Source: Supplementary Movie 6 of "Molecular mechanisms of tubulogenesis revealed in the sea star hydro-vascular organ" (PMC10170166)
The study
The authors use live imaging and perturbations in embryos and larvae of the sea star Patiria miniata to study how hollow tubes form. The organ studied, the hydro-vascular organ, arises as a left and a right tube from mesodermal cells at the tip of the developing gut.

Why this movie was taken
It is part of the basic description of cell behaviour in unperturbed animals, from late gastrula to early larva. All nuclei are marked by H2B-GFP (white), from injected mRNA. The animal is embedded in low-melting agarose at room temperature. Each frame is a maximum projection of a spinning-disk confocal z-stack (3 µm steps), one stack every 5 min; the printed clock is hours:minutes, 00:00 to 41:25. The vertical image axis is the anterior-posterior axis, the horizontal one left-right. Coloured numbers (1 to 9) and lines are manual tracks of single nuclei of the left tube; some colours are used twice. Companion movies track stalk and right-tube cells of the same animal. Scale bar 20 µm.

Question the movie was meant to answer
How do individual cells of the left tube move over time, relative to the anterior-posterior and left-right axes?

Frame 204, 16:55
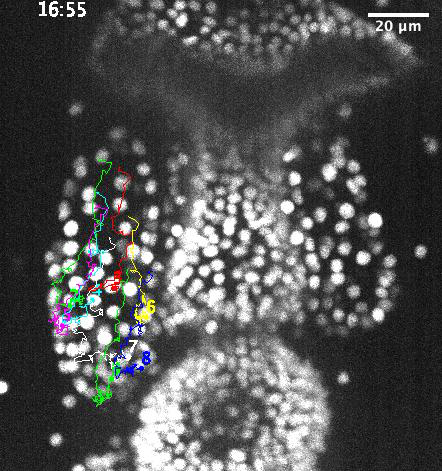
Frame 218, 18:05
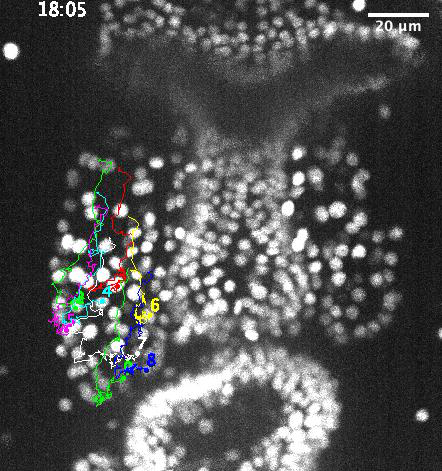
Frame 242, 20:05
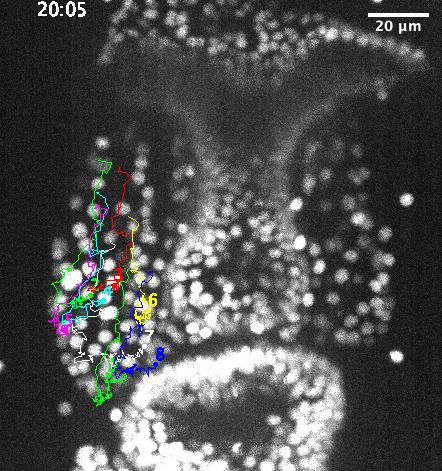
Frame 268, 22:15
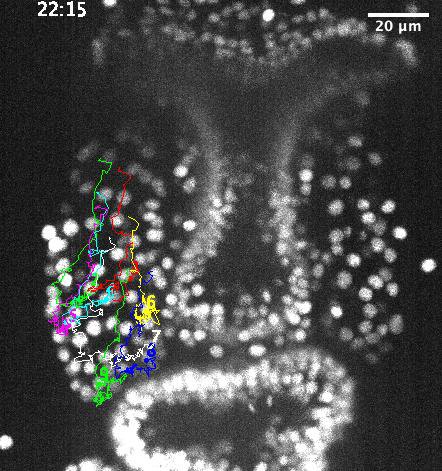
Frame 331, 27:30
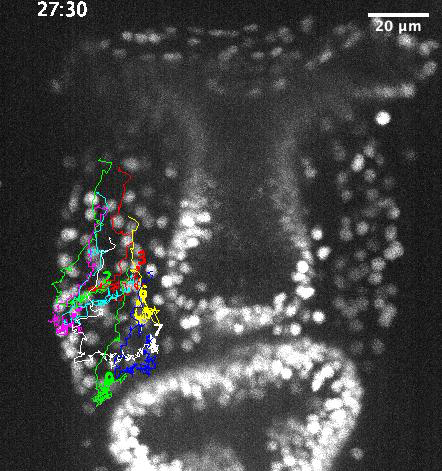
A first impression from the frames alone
Stomach cells may divide at the luminal surface, away from the main nuclear layer. Seen: at 23:40 two compact bright bars, thinner than interphase nuclei, lie about 8 µm apart in the dark stomach space, several µm inside the nuclear row. Smaller elongated bright bodies sit in a similar place at 22:15, 22:25 and 27:10, and bar-like chromatin lies at the luminal edge of the right wall at 27:30. Known: in tall pseudostratified epithelia nuclei move to the apical surface to divide. Inference: the bars are probably anaphase chromatin in cells rounded up at the lumen, which would make the stomach wall pseudostratified and the lumen narrower than the nucleus-free space. The notes describe the lumen but not these bodies. Debris or nuclear fragments in the lumen would look similar in single sampled frames.

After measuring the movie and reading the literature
Some sea star stomach cells divide beside the cavity
In two filmed sea star larvae, seven stomach cells were caught splitting their chromosomes in the nucleus-free space beside the wall, and in the two best-followed cases both daughters went back to the wall.

Some stomach cells of the sea star larva divide in the nucleus-free space beside the wall: I count 7 plate-then-pair events, 5 in the filmed larva and 2 in a second, independent one. Whether that place is the true luminal surface, and whether the wall is pseudostratified, cannot be tested: there is no stomach membrane label and only maximum projections are available.

Of the first reader's four separate candidates, two hold. Around 23:40 a compact body at the inner edge of the wall moves into the dark space, becomes a plate, and splits into bars 8.0 µm apart, about 12 µm from the brightest line of nuclei. Both bars travel back and merge with the row, which itself barely moves. The candidate around 22:15 does the same. The 27:10 object is a crescent that fades without a traceable partner, and the 27:30 bar touches wall nuclei and was not seen to separate.

Return of both daughters was followed in 2 of 7 events, so the wider claim is weaker. Roof or floor cells could project over the cavity in the others; depth shifts at frames 284 and 294-296 show this can happen. Among 83 isolated bodies detected in the dark space, most were not resolvable divisions and many looked like ordinary round nuclei. So lying in that space is not special to dividing nuclei.

I also searched the wall itself for bright bars. Candidates were somewhat enriched near the cavity (94 of 126 within 3 µm, against 1292 of 2056 of all blobs), and none of the strongest was a clear division inside the row. But the wall is bright and crowded and I had no known in-row division as a control, so divisions there are not excluded.

The simplest account is apical mitosis in a tall gut epithelium. Rounding in a single columnar layer explains the films as well as pseudostratification does. The source paper's passages and figures that I opened, including the stills of this very movie, treat division and tracking in the tubes and do not comment on stomach mitosis. The nearest opened study shows essentially the same behaviour in mouse intestinal organoids. What remains is a new animal and organ for a familiar process, and a caution that nuclei alone do not outline the stomach cavity.

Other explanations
1. Debris or dying fragments: <3% for the 2 complete events, because a plate becomes a pair and both rejoin the wall. Not excluded for many of the other isolated bodies.

2. Projection: a roof or floor cell seen over the cavity. About 10% for the 2 complete events, about 30% for the other 5. For: depth shifts at frames 284 and 294-296 bring extra nuclei into the area; interphase-like nuclei also lie there. Against, in the 2 complete events: they leave and rejoin the imaged row while the row stays still.

3. Ordinary mitotic rounding at the apical side of a single columnar layer, not pseudostratification: about 50%. Nothing here separates it from the pseudostratified reading; intestinal organoid cells, columnar in interphase, round up in the top half of the layer.

4. Extruded cells dividing in the cavity: <5% for the 2 complete events (daughters return). Open for events whose daughters were not followed. The crescent at 325-329 may be an extruded or dying cell, or an anaphase with one sister out of view.

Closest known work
Nearest opened: PMC5702049 (passages), H2B-GFP live imaging of mouse intestinal organoids. Same: basal interphase nuclei, apical movement at mitosis, most spindles parallel to the apical surface, basal return. Differs: mouse, estimated apical surface in 3D, 60 mitoses averaged, sister placement and Apc mutants. What is left as new is only the animal and organ: stomach of a larval sea star, 7 events.

PMC11112164 (opened by passages): Patiria miniata blastula, live membranes and nuclei, mitotic rounding and cell packing. Same species; different tissue and stage; the passages found do not report interkinetic migration.

Abstracts only: PMC6957215 (names the gut among pseudostratified epithelia); PMC7342018 (fly wing disc); PMC2791877 (zebrafish retina).
No echinoderm gut example in seven title-and-abstract searches; that does not show there is none.

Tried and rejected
First detector version printed nothing. Detector without isolation filter: 136 larva-1 tracks, mostly wall nuclei, counts discarded. Isolated-body detector: 83 tracks, sorted by eye, finds events only in the dark space. Whole-wall bar search, done to look for divisions inside the row: inconclusive in larva 1, unusable in larva 2 because it picked up track graphics. Outer wall edge from column profiles unreliable; only the row peak used. Movie 5 rejected as a replicate. The 325-329 crescent and the 331 bar not accepted as divisions.

